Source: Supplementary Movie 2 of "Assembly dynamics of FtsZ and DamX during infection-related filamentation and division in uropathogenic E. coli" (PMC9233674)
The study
Uropathogenic E. coli (strain UTI89) infect cultured human bladder epithelial cells in a flow chamber and are then exposed to human urine, which induces filamentation and release of the bacteria. The authors collect the released bacteria and film their growth and division, and the behaviour of division proteins.

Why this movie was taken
It is part of the basic description of what becomes of filaments of different starting lengths after release. Bacteria were washed, resuspended in LB and placed on an LB-agarose pad at 37 °C, without bladder cells or urine flow. It is a single greyscale fluorescence panel; the signal is most likely cytoplasmic sfGFP made constitutively from a plasmid in otherwise wild-type UTI89 (the movie legend does not name the marker). A long filament crosses the field, with other bacteria around it. The printed clock runs from 0 to 140 min over 29 frames, so about 5 min per frame. Scale bar 50 µm.

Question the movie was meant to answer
What happens to a long filament over time once it is in conditions that allow growth?

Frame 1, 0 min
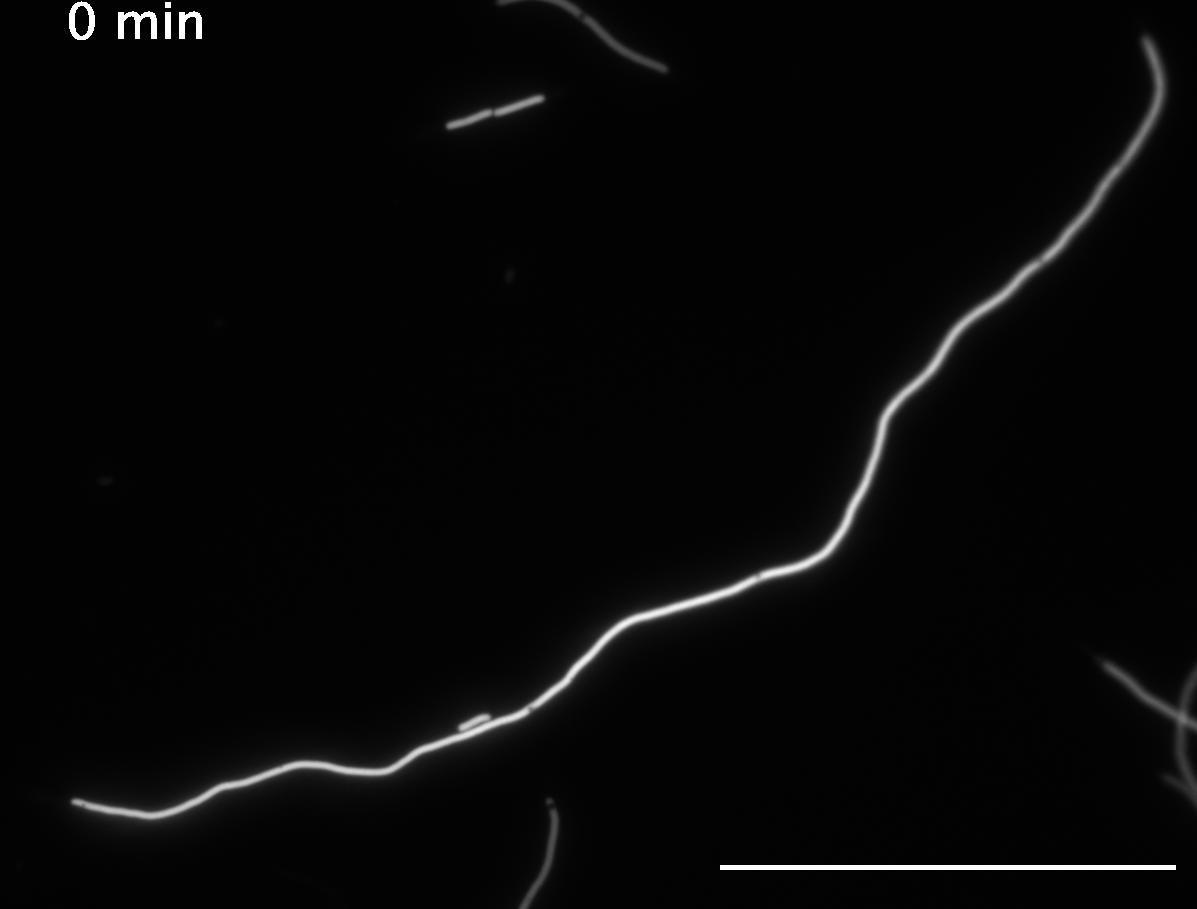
The system is uropathogenic *E. coli* that has been through an infection cycle in bladder cells and left it as filaments. In a normal rod, the tubulin homologue FtsZ assembles into a ring at midcell, between segregated chromosomes, and recruits the machinery that builds the septum. In other work, UPEC filaments from such flow chambers held segregated nucleoids and partial septa [PMC4981707], so chromosomes keep separating while division is held back and a filament carries many potential division sites. Moving the bacteria from urine to warm LB supplies nutrients and removes the inducing conditions. The experiment asks whether such a cell can restart division, where it divides, and whether it keeps elongating. The cytoplasmic signal, probably sfGFP, should dim wherever a septum pinches the cytoplasm.

At 0 min the main filament is roughly 160 µm long, against about 3.7 µm for the rod lying beside it, so it has skipped several rounds of division. Its width is nearly uniform, which suggests that elongation kept its normal geometry. Narrow dips in signal interrupt it at a few widely spaced places, perhaps partial or completed septa, though one frame cannot tell these apart. Nearby, two short rods, each 5–6 µm long, lie end to end across a clear gap, probably recent sisters, so division may not be blocked in every bacterium.

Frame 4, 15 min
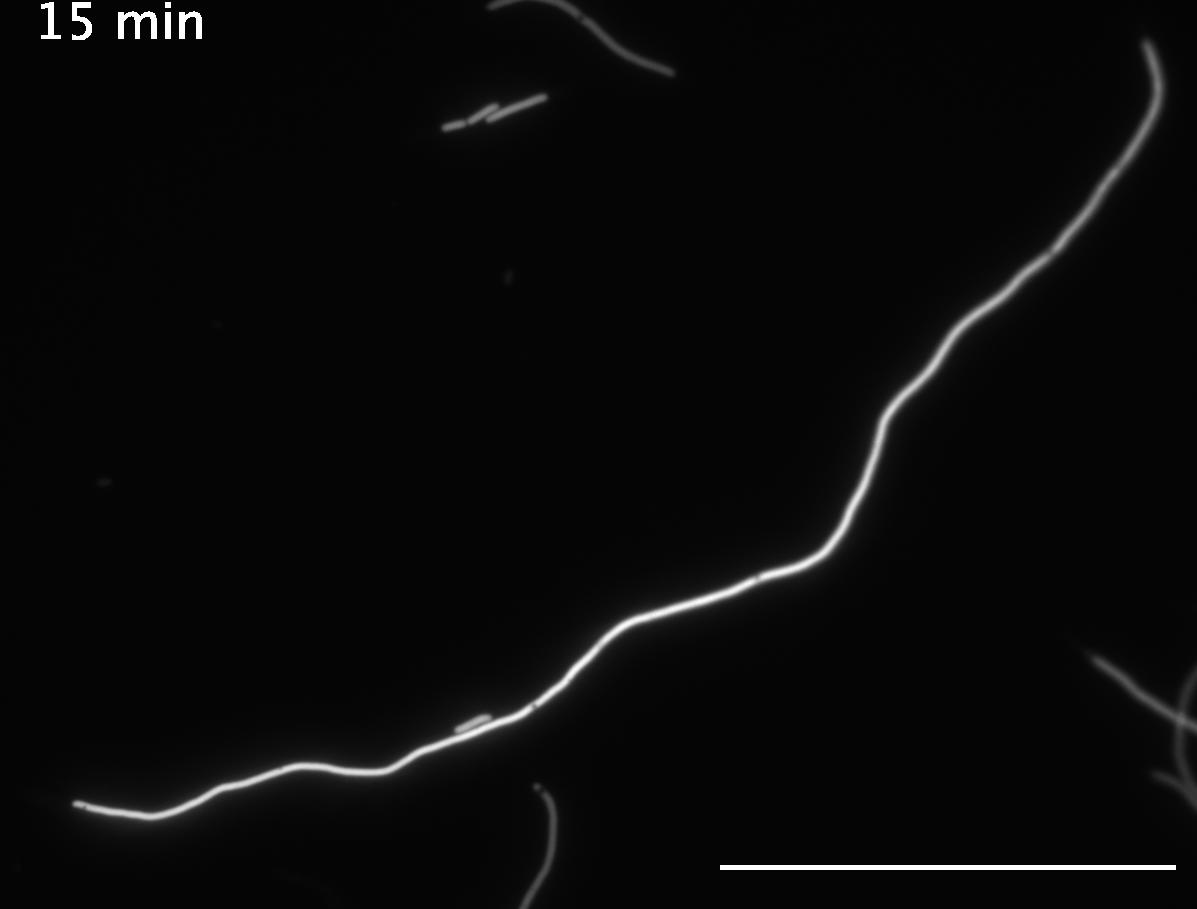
Growth and division have resumed in the small bacteria, while the long filament shows no net elongation. One rod of the end-to-end pair, about 5 µm long, begins to pinch by 5 min and is clearly in two by 10 min. As the three resulting cells lengthen, the inner daughter is pushed out of line and slides alongside its neighbour, so their poles are fully separated. The undivided rod gains about 15% of its length in 15 min, and the tips of shorter filaments also advance, so the LB pad supports wall synthesis.

The main filament's total length, if anything, falls by about 1 µm. It is probably recovering more slowly, although adhesion or damage could also delay it. Most signal dips keep their positions, but the one along the arm beyond the middle moves about 1 µm toward the nearer pole, as if the stretch of cell beyond it were contracting slightly. Sharp dips that persist this way fit real constrictions or septa rather than uneven fluorescence, but cytoplasmic signal cannot show whether they are closed. No segment has separated.

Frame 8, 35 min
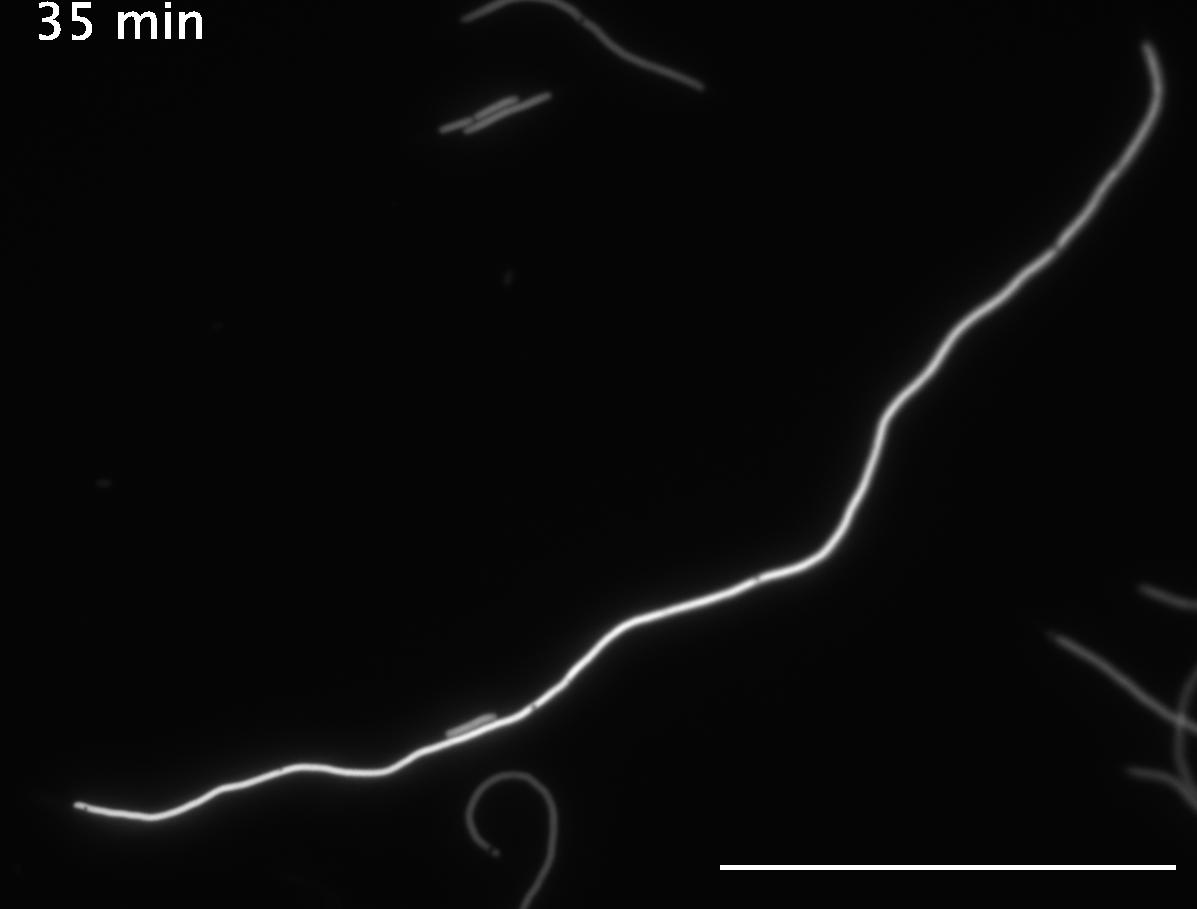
The neighbouring bacteria keep building wall and elongating, while the long filament remains arrested. Its bends and most of its signal dips stay where they were; only the dip on the far arm creeps another half micrometre toward its pole, which is local contraction or slippage rather than growth, since the whole cell does not lengthen. If its tips were merely stuck while it grew, the body should buckle or its bends should deepen, and neither happens, so adhesion alone is now a weak explanation. A long lag or loss of viability fits better, and the dips give little evidence of advancing septation.

The rod beside it lengthens by about 35–40% in 20 min without separating, faster than before, so the pad is not locally short of nutrients. The curling filament's tip advances about 15 µm along its path, carrying a small bead beyond a gap, perhaps a minicell made by division near the pole. Insertion of wall along its length probably pushes the tip forward, and friction or uneven growth may bend it. The growing cells also dim, as expected if expansion dilutes their fluorescent protein, though bleaching could contribute; the arrested filament stays bright.

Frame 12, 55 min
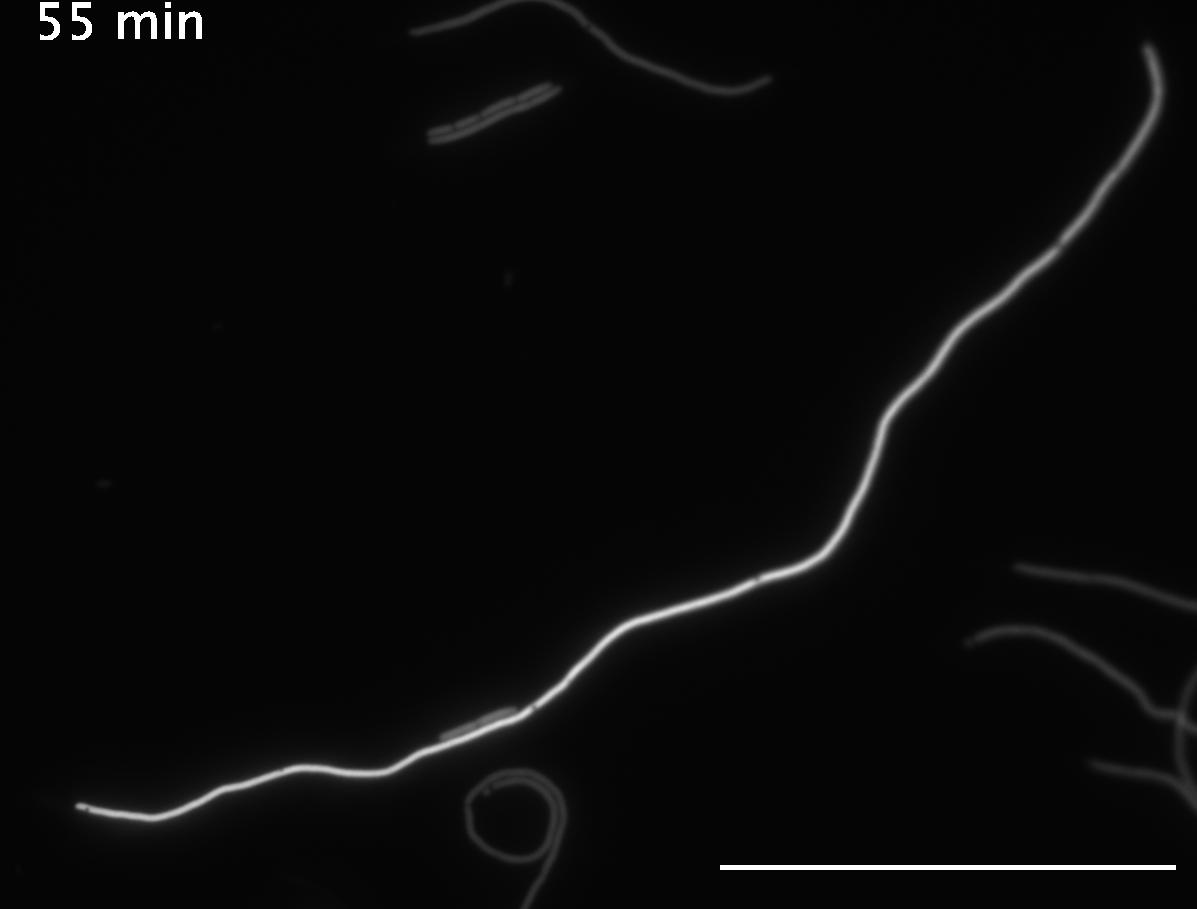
The shorter filaments are now in fast elongation, while the long filament has still not resumed growth after 55 min: its poles, bends and dips are unchanged. One filament visible almost end to end extends from both poles, from about 30 to 43 µm in 20 min, yet stays in one piece. Being long therefore does not itself prevent growth, and wall synthesis can run well ahead of division.

The curling filament closes its loop and its tip, still carrying the bead, starts a second turn against its own body, so the bead remains attached or adherent. Another filament advances its tip about 10 µm and kinks where it crosses a neighbour, probably because new wall is compressed against drag. The long filament shows no such buckling, further favouring true growth arrest. It dims slightly without expanding, so bleaching probably adds to dilution in the growing cells. Among the clustered rods, new gaps suggest further division.

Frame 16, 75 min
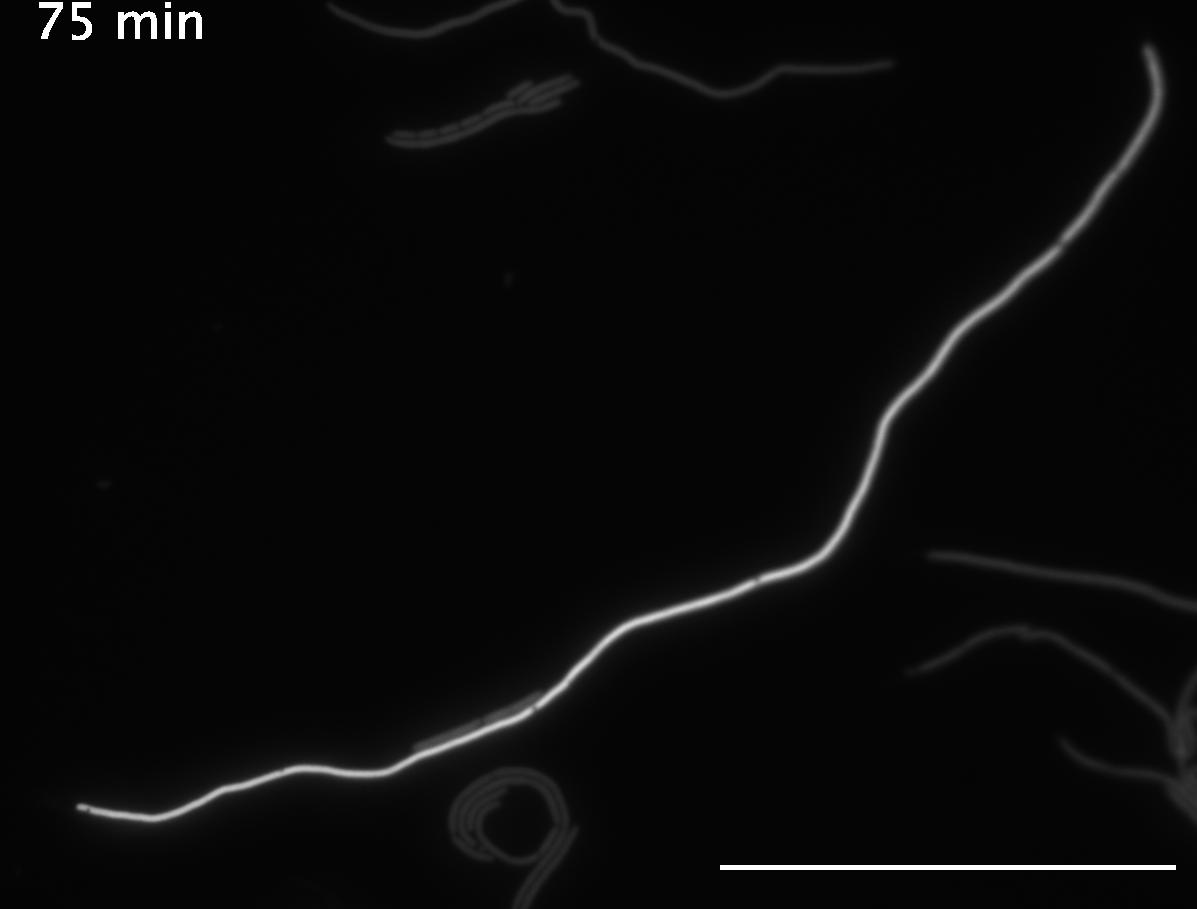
The growing filaments are now starting to divide, so division is catching up with elongation. In the curling filament, the body separates near the base of the loop and again within the coil by 60 min, and the new ends then slide past each other; more breaks follow in the coil. A neighbour beside the long filament's middle stays smooth until 70 min, then shows a sharp sideways step at 75 min. This probably marks a finished septum: once two new poles are closed, continued wall insertion on both sides pushes them out of line.

The long filament bordering the top edge instead folds without separating. Its bends round off smoothly while its tip keeps advancing, so new wall is probably buckling against drag. Another filament, which entered the field after 25 min, advances about 9 µm from 55 min but almost stops by 75 min.

The rod lineage beside the main filament extends from about 9 to 15.5 µm in 20 min, and its shallow midcell constriction deepens to a gap. The clustered rods also split and slide into extra rows, though one strand along their edge stays long.

The main filament touching this growth remains unchanged, without buckling, separation or clearer constriction. That strengthens the case for damage or lost viability over a simple lag.

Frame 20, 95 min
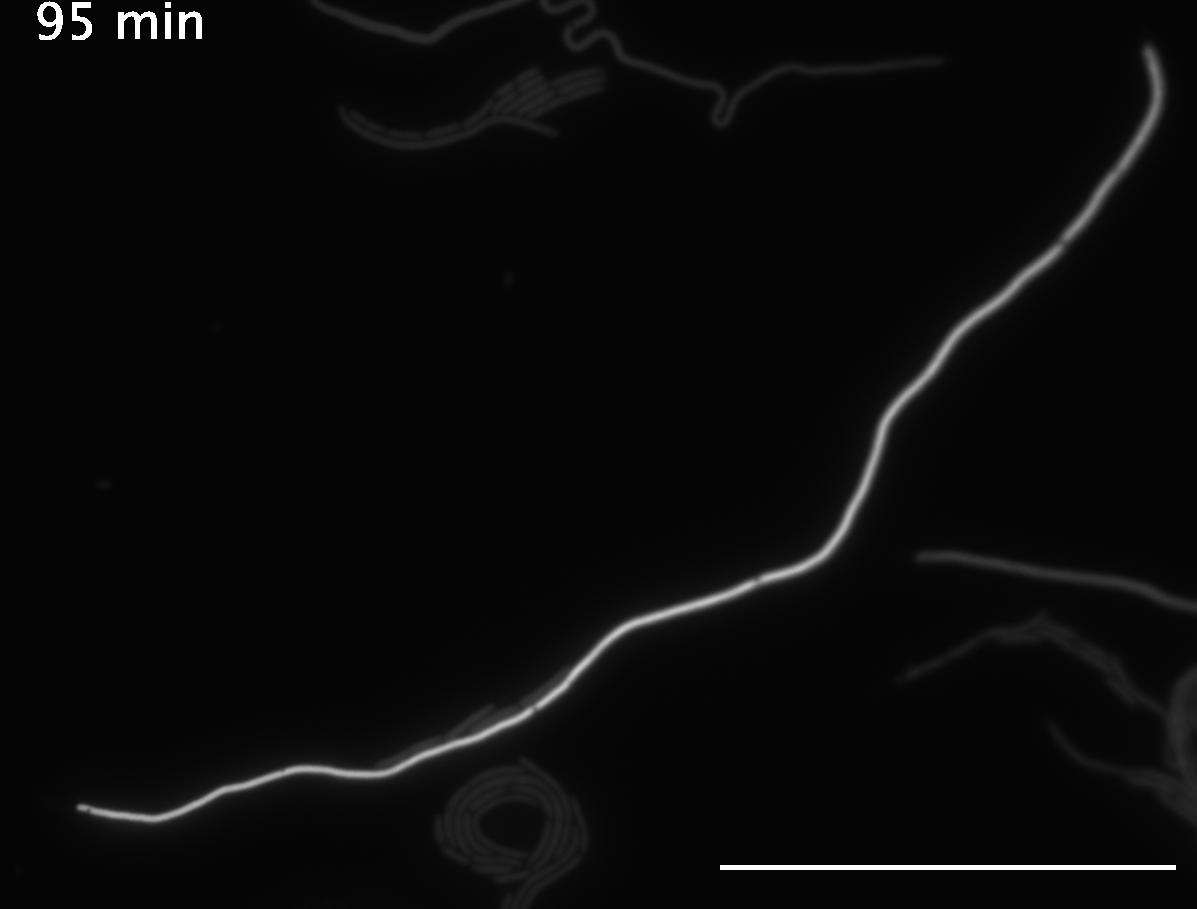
The dividing population is now breaking down into chains of short cells, while the long filament remains arrested at 95 min, with its poles, bends and dips unchanged. The rod lineage lying against it extends from about 15.5 to 25 µm and shows more gaps. By 90 min one daughter is pushed out over its neighbour, as expected when cells with closed poles keep lengthening in a crowded row. The coil thickens into more layers of overlapping pieces, and the filament beside the main one's middle now separates at further sites, so division is spreading along its length.

The filament at the top edge buckles further: a shallow bend sharpens by 85 min and becomes a hairpin by 95 min, beside tightening meanders, while its body looks continuous. New wall outpaces sliding against drag. One stretch of it also begins to widen, from about 0.9 to 1.2 µm, so its rod shape may be failing.

The filament whose tip stopped near 75 min advances only about 1.5 µm, yet brightens by roughly a third at unchanged width. It probably keeps making fluorescent protein while little growth dilutes it.

The arrested filament still holds its fluorescent protein, which argues against lysis; it may be intact but metabolically inactive.

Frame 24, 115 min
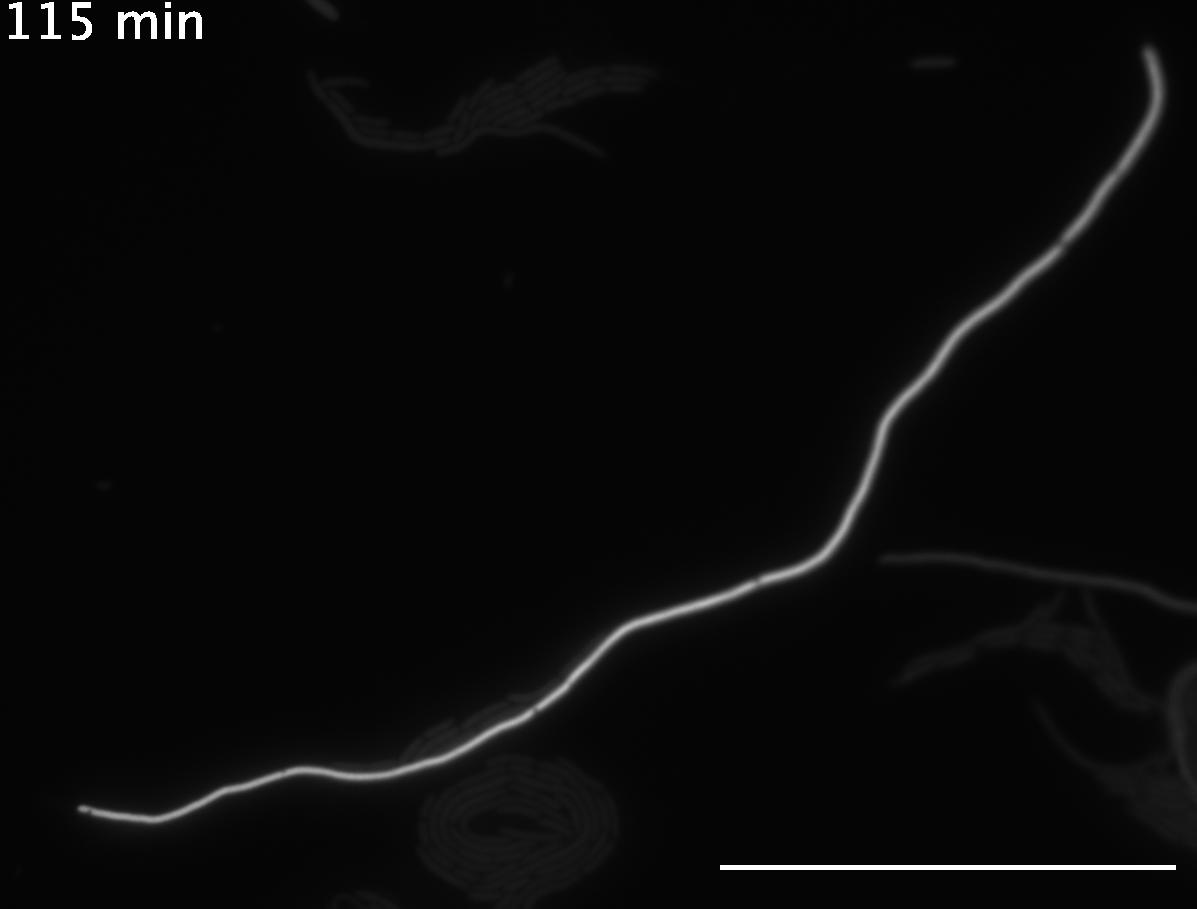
The main event is a death: the buckled filament at the top edge swells and bursts. The stretch that had begun to widen bulges to about 2 µm, twice its former width, by 110 min. By 115 min nearly all of its cytoplasmic signal is gone, while a 4–5 µm piece at its tip and a fragment near the field's edge stay exactly in place. That is lysis, not recoil or drift, and the study's brightfield recording of the same field shows the empty wall left behind (Supplementary Movie 1). The tip piece probably survived because a septum had already sealed it off. In other work on drug-treated *E. coli* filaments, a bulge swells over minutes before explosive lysis [PMC8372035]; the cause of weakening here is unknown.

Meanwhile dividing bacteria turn from chains into microcolonies. The coil widens from about 16 to 22 µm and its central hole closes to a slit. Rods stacking against the long filament push it sideways by about 1 µm, smoothing one bend. This looks passive: the filament is flexible and not firmly stuck there, further weakening adhesion as the cause of arrest. It neither elongates nor separates.

The stalled filament moves again, advancing about 4 µm, mostly after 105 min, and dims as it does so. That fits resumed growth and dilution.

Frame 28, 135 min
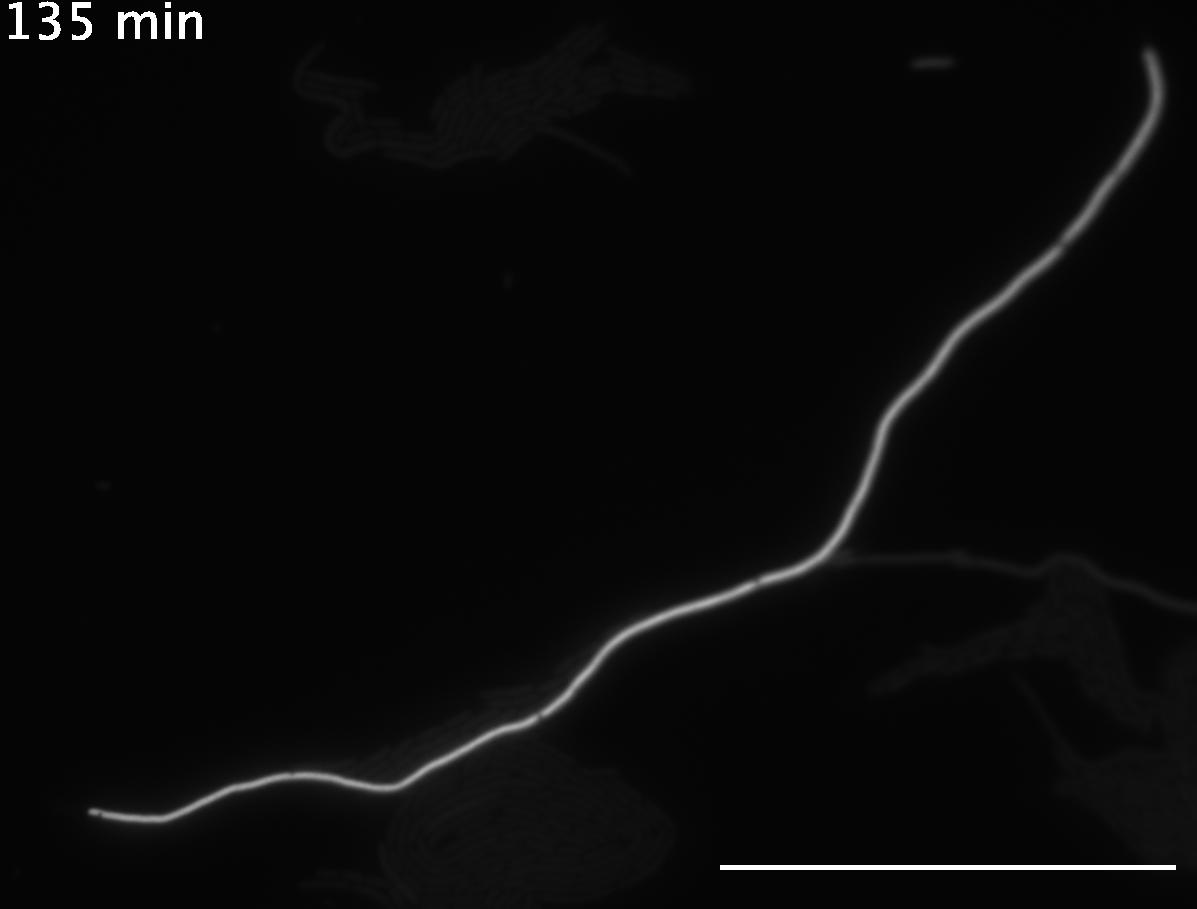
Growing microcolonies now act as presses on the long filament, which still shows no growth or division of its own. The former coil widens from about 22 to 32 µm, and its central slit narrows as daughters keep elongating. Squeezed between this colony and the rods stacked on its other side, the long filament bends more sharply, while its nearby pole is drawn inward by about 1 µm. A cell of fixed length should shorten end to end like this when bent, so the deformation looks passive. The filament does not break at its signal dips, so its segments remain mechanically linked.

The filament that had stalled advances about 5 µm until it meets the long one around 125–130 min. It then bows near the colony beneath it, by buckling, being pushed, or both. Its continued dimming favours real growth over the tip merely being pushed. A small step at 135 min may be its first division.

The tip piece left by the burst filament does not elongate, but its signal rises by about half. It was therefore sealed from the rupture and may still be making fluorescent protein, although shrinkage could also concentrate it. The other fragment, near the field's edge, is gone by 120 min, so it did not last.

